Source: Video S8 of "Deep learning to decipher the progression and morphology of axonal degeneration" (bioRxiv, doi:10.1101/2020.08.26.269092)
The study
The authors grow primary cortical neurons from E14 CD1 mouse embryos in a microfluidic device whose microgrooves separate axons from cell bodies. They expose the axons to hemin, a product of red blood cell breakdown, as an in vitro model of hemorrhagic stroke, and analyse the time-lapse images with neural networks.

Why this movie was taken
It is one of a set of close-up examples used to describe how individual axons look over time in 200 µM hemin. Left: label-free phase-contrast image with clock and scale bar. Right: the same field as segmented by the EntireAxon network, with each pixel assigned to one of four classes: background (black), axon (dark grey), axonal swelling (intermediate grey) or axonal fragment (light grey). The grey levels are the network's calls, not a stain. Frames are 30 min apart; the printed clock runs from 2.0 to 24.0 hours, apparently counted from hemin addition. Scale bar 20 µm. The direction of the cell bodies is not marked.

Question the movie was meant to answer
Does the shape of the axons change during hemin exposure, and if so, how, where and when?

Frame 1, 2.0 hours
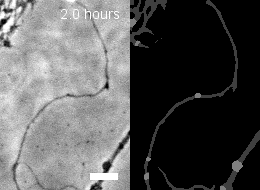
These are distal axons of mouse cortical neurons, separated by microgrooves from the cell bodies that supply most of their proteins and organelles. Normally a microtubule core serves as the track on which motors carry mitochondria and vesicles, while a spectrin-actin membrane skeleton and ATP-driven ion pumps keep the axon slender and its volume steady. Hemin, an iron-containing porphyrin released after bleeding, is known from other work to promote oxidative and membrane damage. The experiment asks whether that injury makes axons swell locally, break up, or both, and in what order.

At 2 hours the thin central axon is still structurally intact: it runs unbroken through its S-shaped course, with nearly even calibre apart from an elongated thickening low on its course and a few small ones. These could be early transport jams or ordinary varicosities packed with organelles. Of the network's three swelling calls here, only the middle one sits squarely on a distinct thickening. The dark knot at its sharp bend, classed as axon, is probably an adhesion point or branch stub. A fine neurite loops beside its lower end. The thicker process nearby, possibly a bundle, already carries a round swelling about 7 µm across, so the axons do not start alike. Without a frame from before hemin, I cannot say whether that swelling is a response to it. No fragments are called yet.

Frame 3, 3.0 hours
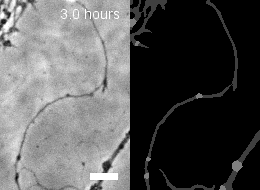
The central axon stays continuous between 2 and 3 hours while its contents and attachments shift locally, so there is still no sign of breakup. Along its lower stretch, the elongated thickening resolves by 2.5 hours into two dark beads about 7 µm apart, which lie about 14 µm apart by 3.0 because the upper one has advanced roughly 10 µm. Beyond the bend, a small bead creeps 6–7 µm the same way over the hour. Movement on that scale suggests mobile cargo or travelling varicosities rather than fixed swellings, but at one frame per half hour a bead could also have dispersed and another formed.

At the bend, the compact knot draws out into a short spur and the bend moves inward by about 2 µm. This favours an adhesion or branch stub under tension over a swelling. The fine neurite becomes wavier, as if slackening. The large swelling on the thick process hardly changes.

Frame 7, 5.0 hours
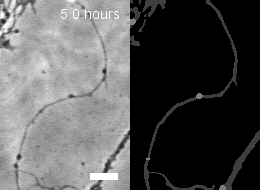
The axons are still redistributing their contents rather than breaking. The clearest case is the thick process: its large round swelling persists through 4.5 hours but is gone at 5.0, leaving a continuous, unevenly thickened shaft. Losing it within 30 minutes without a gap suggests that its contents spread along the process or moved away, so this swelling was not a committed step toward fragmentation.

On the central axon, the two lower beads close from about 14 to 7 µm, mostly between 4.0 and 4.5 hours. The lower one advances about 8 µm, while the upper one shuttles back and forth by 2–4 µm per half hour and ends where it began. The middle bead shifts 2–3 µm toward the bend. Such two-way movement fits clustered cargo that opposing motors are still pulling, though phase contrast cannot identify it. By 5.0 hours a compact bead sits just above the bend, where only a thin spur remains. I therefore correct my either/or reading of the knot: it was probably a stub plus mobile material. The network misses this bead. The fine neurite now visibly meets the axon, possibly as a branch.

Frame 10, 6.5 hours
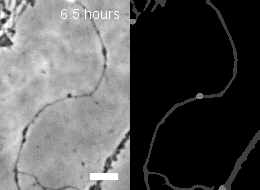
The central axon is still carrying material along an unbroken shaft, so no block to transport is evident by 6.5 hours. The upper of the two lower beads advances about 10 µm by 5.5 hours, then roughly 5 µm per half hour. At 6.5 hours a paired thickening lies there: the bead may have stretched and split, or a second one caught up. The bead above the bend likewise spreads by 5.5 hours, then resolves into two thickenings, the leading one about 14 µm further up. Both travel the same way, but whether toward or away from the cell bodies is unknown. These net speeds are far below those of continuous motor runs, suggesting frequent pauses or a slowly travelling bulge.

The middle bead instead stays within about 2 µm and rounds up, as a docked or stalled cluster might. The network flags only this one. The spur fades and the bend smooths, probably as an attachment lets go. The thick process becomes knobbier, possibly early beading, without breaking.

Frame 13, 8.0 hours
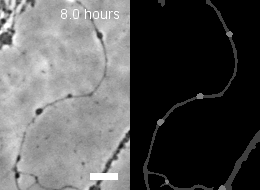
The central axon gathers scattered material into fewer, rounder swellings while both main clusters stay mobile for at least part of the interval. The lower bead advances about 6 µm by 7.0 hours, pauses, then moves about 11 µm after 7.5. Its small follower is gone by 7.5, leaving one dark swelling 4–5 µm wide, probably because they merged; local water entry could add to the rounding. The upper cluster travels 8 µm, then 4 µm, loses its trailing thickening and halts after 7.5. That could be a pause or a beginning stall.

Another thickening passes the branch junction in the same direction, and a second appears below it, so supply along the axon continues. The shaft remains unbroken. The network's lower call at 8.0 sits near the bead's 7.5 position, so it cannot date single events.

The thick process becomes more even, weakening my suggestion of early beading there.

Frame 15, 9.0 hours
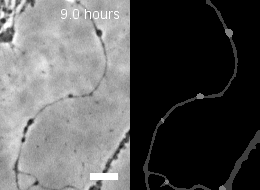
The central axon's lower cargo no longer moves steadily one way, yet the shaft stays continuous. The large round swelling advances another 9 µm by 8.5 hours, then is gone from that site by 9.0. Meanwhile the bead that had passed the branch junction runs up about 18 µm by 8.5, and at 9.0 a chain of three beads lies where it and small thickenings had been. The chain's front bead, the largest, sits about 19 µm behind the swelling's last position. The swelling may have reversed and met this oncoming material. Alternatively, its contents dispersed while newly arriving cargo gathered behind, and frames 30 minutes apart cannot separate these. The middle bead does not visibly enlarge, so the lost material probably did not simply accumulate there. Either way, the trend toward fewer, rounder swellings that I described at 8.0 hours has not held.

The upper swelling shifts only about 3 µm and bulges to one side, which favours a stall over a brief pause; local swelling could contribute. The network's lower call at 8.5 still marks the swelling's earlier site, and at 9.0 it shrinks despite the chain there.

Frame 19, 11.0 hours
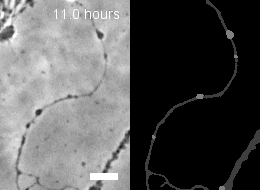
The lower cargo regroups and moves on, so the chain at 9.0 hours was not the start of fragmentation. By 9.5 hours its three beads give way to one swelling about 7 µm long at the leading bead's site, probably by merging. It then advances about 7 and 4 µm in successive half hours, but stops after 10.5. A second bead keeps coming at 8–9 µm per half hour, halving the gap to about 13 µm, with elongated material behind it. Transport therefore still works while individual clusters stall, which could set up a pile-up. The network misses this large swelling from 10.0 onward.

The upper swelling takes a lopsided teardrop shape and slips back about 2 µm without growing, strengthening the case for a stall rather than for continued loading or water entry. Behind it, a small thickening drifts backward by about 8 µm and is still on the shaft at 11.0, so part of its material may have been shed. The middle bead flattens by 11.0 as small thickenings appear beside it, so it may be releasing or exchanging material. The shaft remains continuous.

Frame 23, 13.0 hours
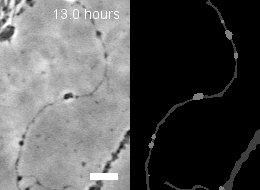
The central axon's main moving swelling reaches the docked middle bead and stays there, so material now accumulates at a fixed site. After its earlier stop it advances about 10 µm by 11.5 hours and 13 µm more by 12.0, then holds through 13.0. It probably fused with the bead, and a light core, clearest at 12.5, could be a vacuole or trapped fluid, though phase optics can also lighten a thick centre.

Behind it, the second bead is gone from its site by 11.5, having either caught up with the leader or fallen back into a compact bead about 11 µm behind. By 12.5 two beads lie there, the larger set back about 4 µm, so forward supply falters. The upper swelling keeps its site but loses roughly 40% of its area by 13.0, so it no longer holds all its material.

By 13.0 the shaft just behind the fused swelling is too faint to follow for several micrometres. The network still calls it continuous: extreme thinning is likelier than a proven break. The fine branch also pales, its junction slides about 5 µm away from the fused swelling between 11.5 and 13.0, and the network drops it.

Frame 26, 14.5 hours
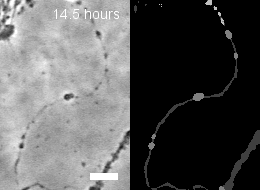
The central axon is now failing along its thin shaft while its swellings survive, the first strong sign of fragmentation here. The network calls fragments at the upper end by 13.5 hours, and by 14.5 the calls reach almost to the upper swelling. The phase image shows separated dots there, though the clock partly covers them. Around the bend, the line breaks into small beads with barely visible shaft between; the network still calls this part axon, so hair-thin links may remain.

The larger swellings no longer travel: the fused one keeps its place, and the larger lower bead slips back only about 2 µm. Halted transport with a thinning shaft fits microtubule and membrane-skeleton collapse, probably from energy loss or calcium-activated proteases, neither measured here. In injured rat optic nerve, calpain is activated early and blocking it limits fragmentation (PMC5109185).

The bead at the branch junction moves about 8 µm further away from the fused swelling by 14.0 and reaches the edge of the field, shifting sideways off the axon's old course while the branch's arch flattens. The shaft above stays put and pales toward its lower end. This suggests tension is pulling junction and branch together off the axon. The thick process hardly changes, so breakdown is specific to individual axons.

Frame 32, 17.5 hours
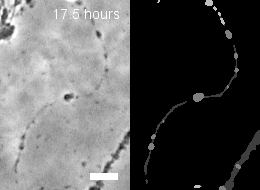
The central axon now breaks down in place: its swellings have stopped travelling, while the thin connections between them disappear. The fine branch, already pulled to the edge of the field, stays there through 15.5 hours. From 16.0 only its dark corner and a short stretch beside it remain, still sinking toward the edge. It is therefore largely being drawn out of view, as expected after detaching from the axon, and its own breakdown cannot be judged. The swellings barely shift meanwhile, so the remaining axon is probably held to the substrate or no longer under much tension.

From 16.0 hours the network begins to lose shaft behind the fused swelling, where phase contrast had faded by 13.0, and by 17.5 it calls a gap of 4–5 µm. A gap also opens beside the upper swelling, and the lower end becomes a separate speck. Hair-thin membrane links could still remain. A pale rim slowly spreads from one side of the fused swelling, possibly an early bleb.

The larger lower bead pales without travelling, perhaps losing dense contents or taking up water. The thick process remains continuous, but one neck beside its new swelling call is growing paler, so injury has begun there too, later than in the central axon.

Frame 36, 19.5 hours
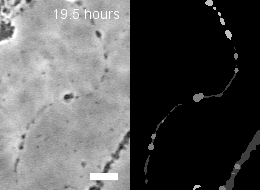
The central axon continues to disintegrate where it stands: its swellings stay within about 1 µm of their sites while the shaft between them is lost piecemeal. With neither cargo movement nor recoil, slow dismantling of the remaining membrane and cytoskeleton fits better than tearing under tension. The network's gap behind the fused swelling widens to about 8 µm, mainly after 18.5 hours. New gaps appear beyond the larger lower bead by 18.5 and then around the small beads near the bend. In phase contrast that lower bead is now compact and set apart from the remnant below it. This weakens my earlier suggestion of water uptake; losing volume as its links pinch off is likelier. The pale rim on the fused swelling has become a distinct one-sided bulge 2–3 µm deep, which fits a membrane bleb or escaping contents.

The upper swelling barely changes in phase, yet the network relabels it from swelling to fragment between 18.0 and 19.5. So a fragment here can be a former swelling left isolated, although the call itself does not date its separation.

The thick process remains joined, but its pale neck is now a thin, low-contrast link between two clumps, so it is beading locally rather than staying intact.

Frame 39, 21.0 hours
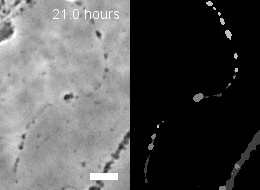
The central axon is passing from a chain of beads on failing threads to isolated remnants, still without movement: its swellings keep their sites, so transport and recoil remain absent. Between the bend and the fused swelling, shaft that the network still called continuous at 20.0 hours is in pieces by 21.0, and the two small beads above it are relabelled from swelling to fragment, one by 20.5 and the other by 21.0. Behind the fused swelling, the called gap widens from about 8 to 26 µm, mostly by 20.5. Phase contrast still shows a faint, dotted trace across much of that gap, so thin membrane remnants probably persist and the network exaggerates the sudden loss.

The pale bulge on the fused swelling keeps spreading, by roughly another micrometre. Its slow one-way growth since about 15 hours favours a bleb or gradual leak over a change of focus.

The thick process, which the network still calls continuous, is close to breaking at its neck: by 20.5–21.0 the link there has faded almost to background, with the clumps on either side unmoved.

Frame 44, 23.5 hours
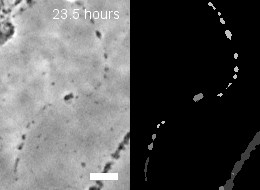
The central axon has largely finished breaking up, and its remains now sit where they formed. The swellings keep their sites, as expected once transport has stopped and only adhesion holds the pieces, while the last thin links still erode. Behind the fused swelling, the faint curved trace comes apart from the small bead at its far end by 22.5 hours, leaving an isolated arc of shaft roughly 11 µm long. On the bend side, the network drops the last thread and relabels the nearby shaft pieces as fragments by 22.5, leaving a called gap of about 10 µm, although a dot persists there in phase contrast.

The fused swelling keeps its pale bulge. The network briefly calls the whole body axon at 22.5, then swelling again from 23.0, though it is isolated throughout. The class therefore does not reliably report either shape or connection.

The thick process now parts at its neck: by 22.0 hours no link remains visible, and a clear space of 2–3 µm separates two clumps that have not recoiled. The network still bridges it as continuous axon. A thread too thin to see could persist, but this process is probably entering the same piecemeal breakup about nine hours after the central axon's shaft began to fail.

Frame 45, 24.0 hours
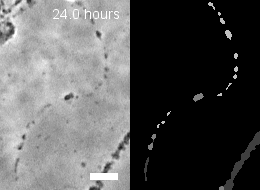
The central axon has reached a near-static end state: over this last half hour its remnants keep their places, with no sign of renewed transport, retraction or clearance. Behind the fused swelling, the network adds a fragment, so its called gap shrinks from about 26 to 17 µm. This is detection of material already there rather than regrowth, because the isolated faint arc of shaft was present before; some thin membrane probably still resists pinching apart.

Across the movie, this axon first moved and merged its swellings, then stalled and thinned from about 12 to 13 hours, and fragmented piecemeal afterward. That order fits transport failure preceding, and perhaps contributing to, structural collapse, but does not prove cause. The thick process keeps the 2–3 µm space at its neck, although the network still calls it continuous: it has probably followed the central axon into fragmentation, much later and so far at one place. Without an untreated axon in this field, hemin's specific contribution cannot be isolated here.

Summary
Distal axons depend on motor transport along microtubules, while the membrane skeleton and ion pumps maintain their calibre and volume. In 200 µM hemin, the central axon starts at 2.0 hours as a continuous, nearly even shaft. Through about 12 hours its swellings travel, sometimes in both directions, pause, probably merge and sometimes disperse, so the shaft still supports transport. Around 12–13 hours the main swelling stops at a docked bead, probably fusing with it, and the shaft behind it fades. Fragment calls begin at the upper end at 13.5 hours, the fine branch is pulled off and drawn to the edge of the field, and the thin shaft disappears piecemeal through 24.0 while the larger swellings remain in place. A pale bulge grows slowly from the fused swelling from about 15 hours, probably a bleb. This order fits transport failure and cytoskeletal collapse, perhaps through energy loss or calcium-activated proteases, none of them measured here; the authors title this pattern "transport degeneration". The neighbouring thick process loses an early swelling by 5.0 hours, thins at one neck from about 15 hours and parts there by 22.0, although the network still calls it continuous.

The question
Yes, but the movie answers it partly. The central axon changes from a smooth shaft (2.0 hours) to one with mobile swellings (6.5), then stalled swellings on a thinning shaft (13.0), and finally separated remnants (19.5 and 24.0). Loss starts at the upper end and beside the fused swelling, then spreads patchily; the thick process follows about nine hours later, at one neck so far. Exact timing from the network is uncertain: its swelling calls look blended over about 1.5 hours either side, so it misplaces moving swellings, and it bridges faded or parted shaft and later misses faint threads. This field has no untreated axon, no frame before hemin and no marked cell-body direction, so it cannot establish the direction of degeneration. In the study's vehicle movie, axons also carry swellings but keep growing and stay almost free of fragment calls to 24 hours, which points to breakup rather than swelling as the hemin effect, though one field cannot settle it.

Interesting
First, early swellings are mobile and reversible: material advances through 12.0 hours, and the thick process loses a large swelling between 4.5 and 5.0. They may be clustered cargo rather than committed damage. Swellings that form and vanish are also known from other injured axons (PMC11581001). I am fairly confident of the movement, less so of its nature. Labelled mitochondria and vesicles, imaged every few seconds with vehicle controls, would test this.

Second, the shaft beside the fused swelling fades by 13.0 hours, whereas the swelling survives to 24.0. Stalled swellings may mark weak neighbouring shaft; one axon makes this tentative. Membrane, tubulin and calcium reporters could show whether the cytoskeleton fails before the membrane separates. Calpain inhibition, which limits fragmentation in crushed optic nerve (PMC5109185), could test the mechanism.

Third, the thick process holds together about nine hours longer than the thin axon, then parts at a neck between clumps, again without recoil. Calibre, bundling or energy reserve could set this delay. The difference is clear, its cause speculative. Sparse labelling would distinguish bundles from single axons, and ATP imaging across many calibres would test the energy explanation.

